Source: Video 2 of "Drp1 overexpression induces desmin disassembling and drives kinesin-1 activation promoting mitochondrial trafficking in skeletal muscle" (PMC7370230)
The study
The authors use mice that overexpress Drp1, a protein known for mediating mitochondrial fission, specifically in skeletal muscle (called Drp/MC). They ask whether Drp1 level bears on where mitochondria sit in muscle cells and how they move. The mice were crossed with PhAM mice, whose mitochondria carry a photo-activatable fluorescent label.

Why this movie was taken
It compares mitochondria in cultured living myotubes of the two genotypes. Satellite cells from the muscles were differentiated for 48 h into myotubes. Upper half: wild-type (WT/PhAM) myotube; lower half: Drp1-overexpressing (Drp/MC/PhAM) myotube. Green is the mitochondrial label, excited at 488 nm; nothing else is labelled. Spinning-disk confocal, 60x objective, 37°C and 5% CO2. One image every 10 s for about 10 min (60 frames), played at 15 frames per second. No clock or scale bar is visible in the frames supplied.

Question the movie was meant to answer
How much do mitochondria change position over about 10 min in each genotype, and does this differ between the two?

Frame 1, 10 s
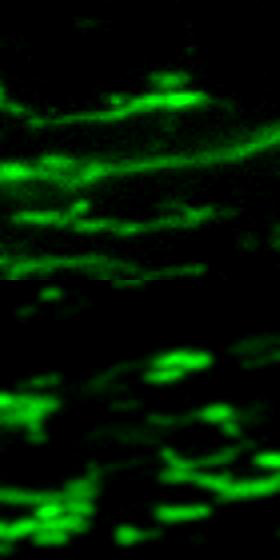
Each half shows part of a living myotube, the multinucleate cell made when satellite-cell progeny fuse, with only its mitochondria labelled. In myotubes generally, microtubules run mostly along the cell's long axis, and kinesin and dynein motors pull mitochondria along them while tethers hold others in place. Fusion joins mitochondria into longer units. Drp1 opposes this: recruited from the cytosol, it assembles around the outer membrane and constricts it until the mitochondrion divides. Extra Drp1 could yield smaller, more easily carried pieces, or could alter attachment to the cytoskeleton; the film tests whether position changes differ over ten minutes.

At the start, the wild-type mitochondria form long, thin, nearly parallel filaments, probably following the myotube axis, with a few short bodies alongside. The Drp1-overexpressing myotube holds more short, thick rods and compact clusters separated by mitochondria-poor cytoplasm, which fits a shift toward fission. The shift is incomplete, because the close-up shows a branched, elongated mitochondrion beside isolated rods; some apparent breaks may be mitochondria leaving the optical section. Many rods still lie roughly along a common axis, so alignment is not lost. One frame shows arrangement only, and mobility cannot yet be judged.

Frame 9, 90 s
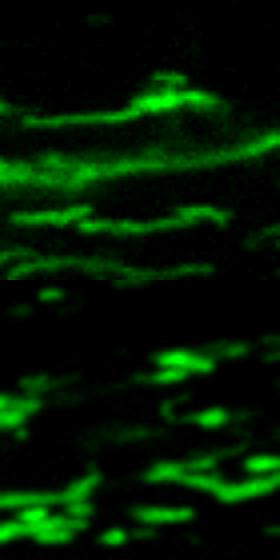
In the wild-type myotube, mitochondria bend and shift locally rather than travelling far. The filaments hold their lanes: a side projection flattens into line with one filament, and two filament ends advance slightly along their length, probably by motor pulling or sliding. A neighbour overlapping the far end of the uppermost filament has pulled clear by 80–90 s. The small body above that filament appears to touch it briefly, without clear evidence of fusion.

In the Drp1-overexpressing myotube, much of the population already creeps one way along the cell axis. The isolated rod glides endwise by roughly a third of its length; the round body near it, the end of the branched mitochondrion and the left-hand and lower clusters move the same way by about a sixth to a third of a rod length. The upper cluster and a small body near the field's margin do not follow, so rigid drift of the whole field cannot explain this; cytoplasmic flow, slow deformation of the cell or transport on shared tracks could. The branched mitochondrion's short arm folds into its body, while a thin tubule beside a rounded mitochondrion curls into a hook, suggesting uneven pulling or release of tension. No division is clear, and this interval does not yet establish a genotype difference in mobility.

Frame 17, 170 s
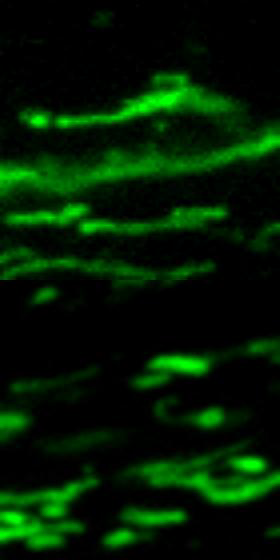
A mobile subset now stands out in both myotubes, while most mitochondria stay local. In the wild-type cell, the near end of the uppermost filament withdraws along its lane by roughly a sixth of the filament's length. A short mitochondrion enters the imaged region and runs along the vacated lane, stopping just short of that end by 170 s; this lengthwise run suggests motor transport, with no lasting fusion visible. Between 100 and 140 s, the filament in the third lane extends a thin tubule toward a neighbour while its middle becomes thin and beaded. By 160 s the tubule has broken up or withdrawn and the filament looks continuous again, so the beading was probably stretch under a pull, not completed division.

In the Drp1-overexpressing cell, a faint rod emerges beside the upper cluster and glides steadily away along the shared axis, then nearly leaves focus. Another short body then slides partly clear of the cluster; these may have been separate, overlapping mitochondria, so fission cannot be claimed. The slow shared creep continues, carrying the lower cluster and, by less, the branched mitochondrion. The hooked tubule keeps its shape and nearly its place, perhaps tethered. Excess Drp1 has clearly not abolished movement.

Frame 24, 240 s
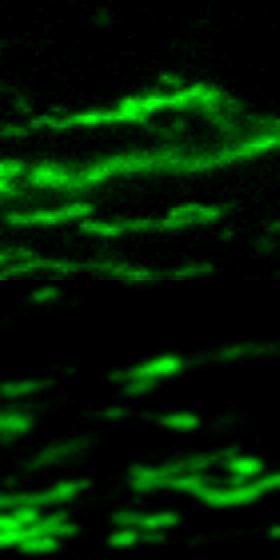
Mitochondria in the Drp1-overexpressing myotube continue short runs along the shared axis. The hooked tubule unfolds by 190 s and gathers into a small body by 200–210 s, and the rounded mitochondrion behind it follows by a little less than its own length, becoming teardrop-shaped. That pattern suggests a released tether and a motor pull. The tether I inferred earlier was therefore temporary at most. A very faint strand between the two comes and goes, so complete fission is unproven. The upper cluster shifts the same way and its rods re-sort, moving several times farther than the isolated rod and the branched mitochondrion. Movement this uneven goes well beyond the slow shared creep.

In the wild-type myotube, the short mitochondrion meets the uppermost filament by 180 s. The two then look continuous and end in a thin, wavy tail, which fits fusion but could be overlap. By 230–240 s the same filament puts out a short side branch from its underside, probably drawn out by a pull across the lane. The second lane resolves into lumps with a gap by 230–240 s, possibly fission, separating overlapped mitochondria or a focus change. The third and fourth lanes mostly hold, so wild-type remodelling is largely in place.

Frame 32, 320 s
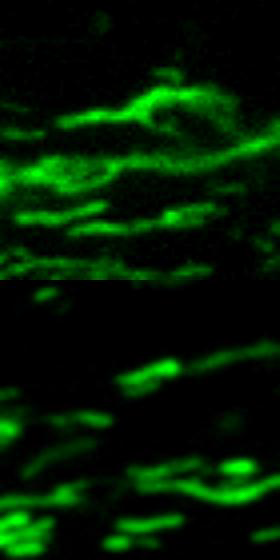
The Drp1-overexpressing myotube now shows its clearest long run. The teardrop-shaped mitochondrion creeps until about 280 s, then speeds up, covering roughly two body lengths by 320 s and stretching into a rod as it nearly catches the small body ahead. A pause followed by fast axial travel suggests motors overcoming a tether, with both bodies probably on one track. The left-hand rod and lower cluster shift the same way and a rod enters from the opposite side, but the isolated rod and upper cluster move very little, so local flow could help but the slow shared creep cannot explain the run. The branched mitochondrion mostly holds while its upper arm shortens.

In the wild-type cell, two third-lane filaments slide past each other in opposite directions, excluding drift there. The uppermost filament retracts its wavy tail, and its side branch curls into a hook reaching toward the second lane. Just beneath it a thin filament enters the region by about 240 s, pushes its tip along the axis until about 280 s, then pauses: lengthwise travel occurs here too. The second-lane gap is bridged by 320 s as a thin tubule curves back beneath the lump, weakening my earlier fission reading; overlapping tubules changing focus remain possible.

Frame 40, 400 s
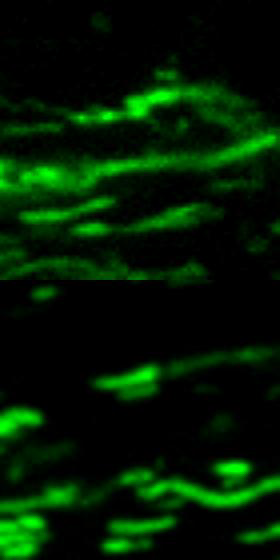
The Drp1-overexpressing myotube again moves mitochondria along its axis in stop-and-go fashion. The travelling rod barely moves until 330 s, jumps by 350 s, pauses, then reaches a bright mitochondrion near the edge of view. By 380 s the two look like one bent body, which could be fusion or overlap. The upper cluster, nearly stationary since about 250 s, slides the same way with the long faint rod behind it keeping pace, probably on shared tracks. The isolated rod shifts only about half as far as the cluster, so shared creep supplies part of the cluster's movement but little of the traveller's.

The branched mitochondrion's upper arm shortens, and by 380 s a short piece lies apart from the main body. This is the best fission candidate so far, though two overlapping mitochondria sliding apart would look similar.

In the wild-type cell, a third-lane filament thins to a near gap at 360–380 s, looks bridged at 390 s and thins again, favouring stretch or focus change over division. The uppermost filament becomes beaded while its near end keeps withdrawing, and the thin filament beneath it resumes its advance in the same direction. Sliding on parallel tracks or a shared local pull could do this. The other lanes largely hold.

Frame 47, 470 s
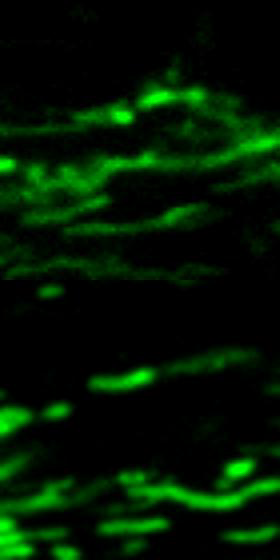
The Drp1-overexpressing myotube releases two more small mitochondria into lengthwise runs. The dimmer rod of the upper cluster lags beside its bright partner until 430 s, slides clear by 450–460 s, then covers roughly its own length every 10 s, heading the way the earlier travelling rod went and nearing the same bent body by 470 s. Its partner slips that way, becomes wedge-shaped and springs back, as a tethered mitochondrion under pull might. Motors on a shared track probably explain both. Below the isolated rod, a round body jumps the same way between 420 and 430 s, leaving behind a fainter neighbour. That neighbour was already distinct beside it earlier, so parting of two adjacent mitochondria is likelier than fresh division. The short piece beside the branched mitochondrion remains apart, though close.

In the wild-type myotube, the beaded uppermost filament opens a gap at 430 s that persists, with one end rounding up: its best fission candidate, although a focus change or the parting of touching mitochondria remains possible. The third-lane near-gap is bridged by 410 s and stays so, further weakening division there. The thin filament below the uppermost one keeps advancing, so wild-type mitochondria keep their lanes but not always their place along them.

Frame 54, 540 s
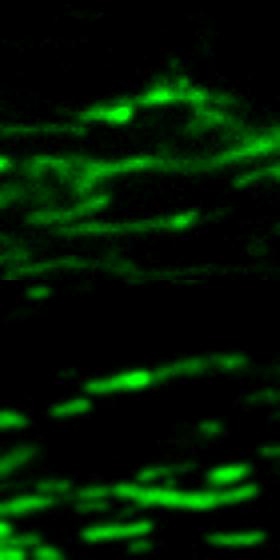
The Drp1-overexpressing myotube reverses one of its travellers. The small rod that ran up to the bent body backs away between 470 and 500 s, lengthening as it goes, while the bent body draws out a thin taper toward it. A brief attachment pulled taut between them, a switch between opposing motors, or recoil after contact could do this; in vitro, adaptors seem to let kinesin and dynein take turns rather than pull against each other (PMC10011603). No lasting fusion formed. From 510 s the rod slips back the way it first ran. Most other mitochondria shift that way over the interval, by up to a quarter of a rod length, including the long wavy one, whose free end slides into view, and the rods below it. The bright former partner moves much less. Such a shared but unequal shift points to cytoplasmic flow or slow deformation of the myotube added to motor transport. A rounded body beside the wavy mitochondrion loses its short stalk and lengthens, and a faint body drifts into focus.

In the wild-type myotube, the uppermost filament's gap looks bridged by 530–540 s, weakening my fission reading. Second-lane lumps blend into a tubule network and a third-lane tip gathers into a knob. A short filament below the second lane slides along its axis toward the edge of the region, so the lanes hold while a few mitochondria travel within them.

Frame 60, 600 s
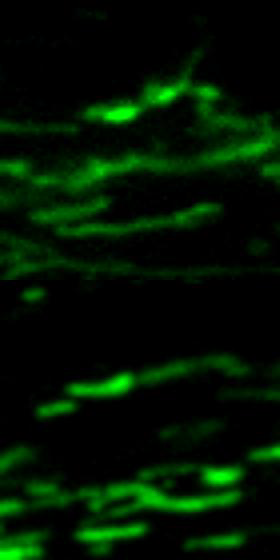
The Drp1-overexpressing myotube ends with its mitochondria moving mainly as a group. The small rod that had reversed continues back the way it first ran, in step with its bright former partner and the long wavy mitochondrion, while the remains of the bent body leave view ahead of them. The isolated rod and others below shift the same way by smaller, unequal amounts, and the slanted rod at the edge barely moves. Flow or uneven deformation of the myotube, perhaps with motor pulling, explains this better than rigid drift. The faint body that had drifted into focus gives way to two dim streaks, probably by changing depth.

In the wild-type myotube, the third-lane knob unpacks into a tapered tip by 580 s, and at 590 s the uppermost filament shows a thin tubule at a steep angle to its lane, probably pulled out along a cytoskeletal track. The short filament below the second lane slides on, almost out of the region, while the longer filaments keep their lanes.

Over ten minutes, mitochondria change position more in this Drp1-overexpressing field. About one rod length of that is a steady shift shared by most of the population, on top of which a few bodies make long individual runs. One field per genotype cannot establish a general difference.

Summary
Myotube mitochondria are positioned by a balance between motors pulling along cytoskeletal tracks, tethers and cytoplasmic flow, while fusion and Drp1-driven fission set their size. The wild-type myotube keeps long mitochondria in axial lanes from 10 to 600 s and remodels them mostly in place: tubules extend and retract, third-lane neighbours slide past each other (about 320 s), and a gap in the uppermost filament (430 s) later looks bridged. Travel along lanes also occurs: a short mitochondrion runs up to that filament by 180 s, a thin filament advances beneath it (240–500 s) while its own near end withdraws, and a short filament slides almost out of the region (470–600 s).

The Drp1-overexpressing myotube starts with shorter rods and clusters, although some long and branched mitochondria persist. Most of the population shifts slowly one way along the axis throughout, unequally from place to place, suggesting flow or cell deformation. Individual runs add to this. One mitochondrion crept, then ran in bursts (280–380 s) until it met a neighbour. A small rod left the upper cluster at about 450 s, backed away from that neighbour (470–500 s), then resumed its first direction. Neither myotube showed an unambiguous division or fusion.

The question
The movie answers this partly. Over 480 s the wild-type pattern stays similar to itself in place (correlation about 0.7), whereas the Drp1-overexpressing pattern hardly does (about 0.2). Allowing for one common shift of about a rod length raises the latter to about 0.6, so most of the difference in this field is collective movement. That shift is not simply stage drift, because a small body near the margin moves much less and regions differ. Individual transport is still clear: the fast traveller crosses about five body lengths between 170 and 380 s, several times the shared shift. The companion pair of myotube fields ranks the genotypes the same way with less common shift, though their crowding differs. Sliding along a continuous filament is hard to see, so wild-type movement may be underestimated. One field per genotype cannot establish a general effect.

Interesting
1. Relatively long mitochondria also move in the Drp1-overexpressing myotube, without visible division first. Excess Drp1 might loosen anchorage or increase motor pulling as well as making smaller cargo, or this cell may simply have been creeping. The movement is clear; the cause is speculative. Test: compare length-matched mitochondria, fission-defective Drp1, and motor or tether perturbation, with a non-mitochondrial marker to subtract flow.

2. Net displacement there is mostly in one direction, with pauses and one reversal. The steady shared part fits one-way flow or cell deformation; the runs could reflect polarised microtubules and switching motors. I am confident of the bias in this field, not its cause. Test: track microtubule plus ends with EB3 alongside lysosomes and mitochondria, then depolymerise microtubules.

3. Wild-type filaments repeatedly bead or nearly separate, then look continuous (third lane, 360–410 s; uppermost, 430–540 s). This could be reversible stretching, aborted constriction, fission followed by fusion, or focus change. Confidence is low. Test: fast volumetric imaging with labelled Drp1, and local photoactivation of a matrix marker to test continuity.

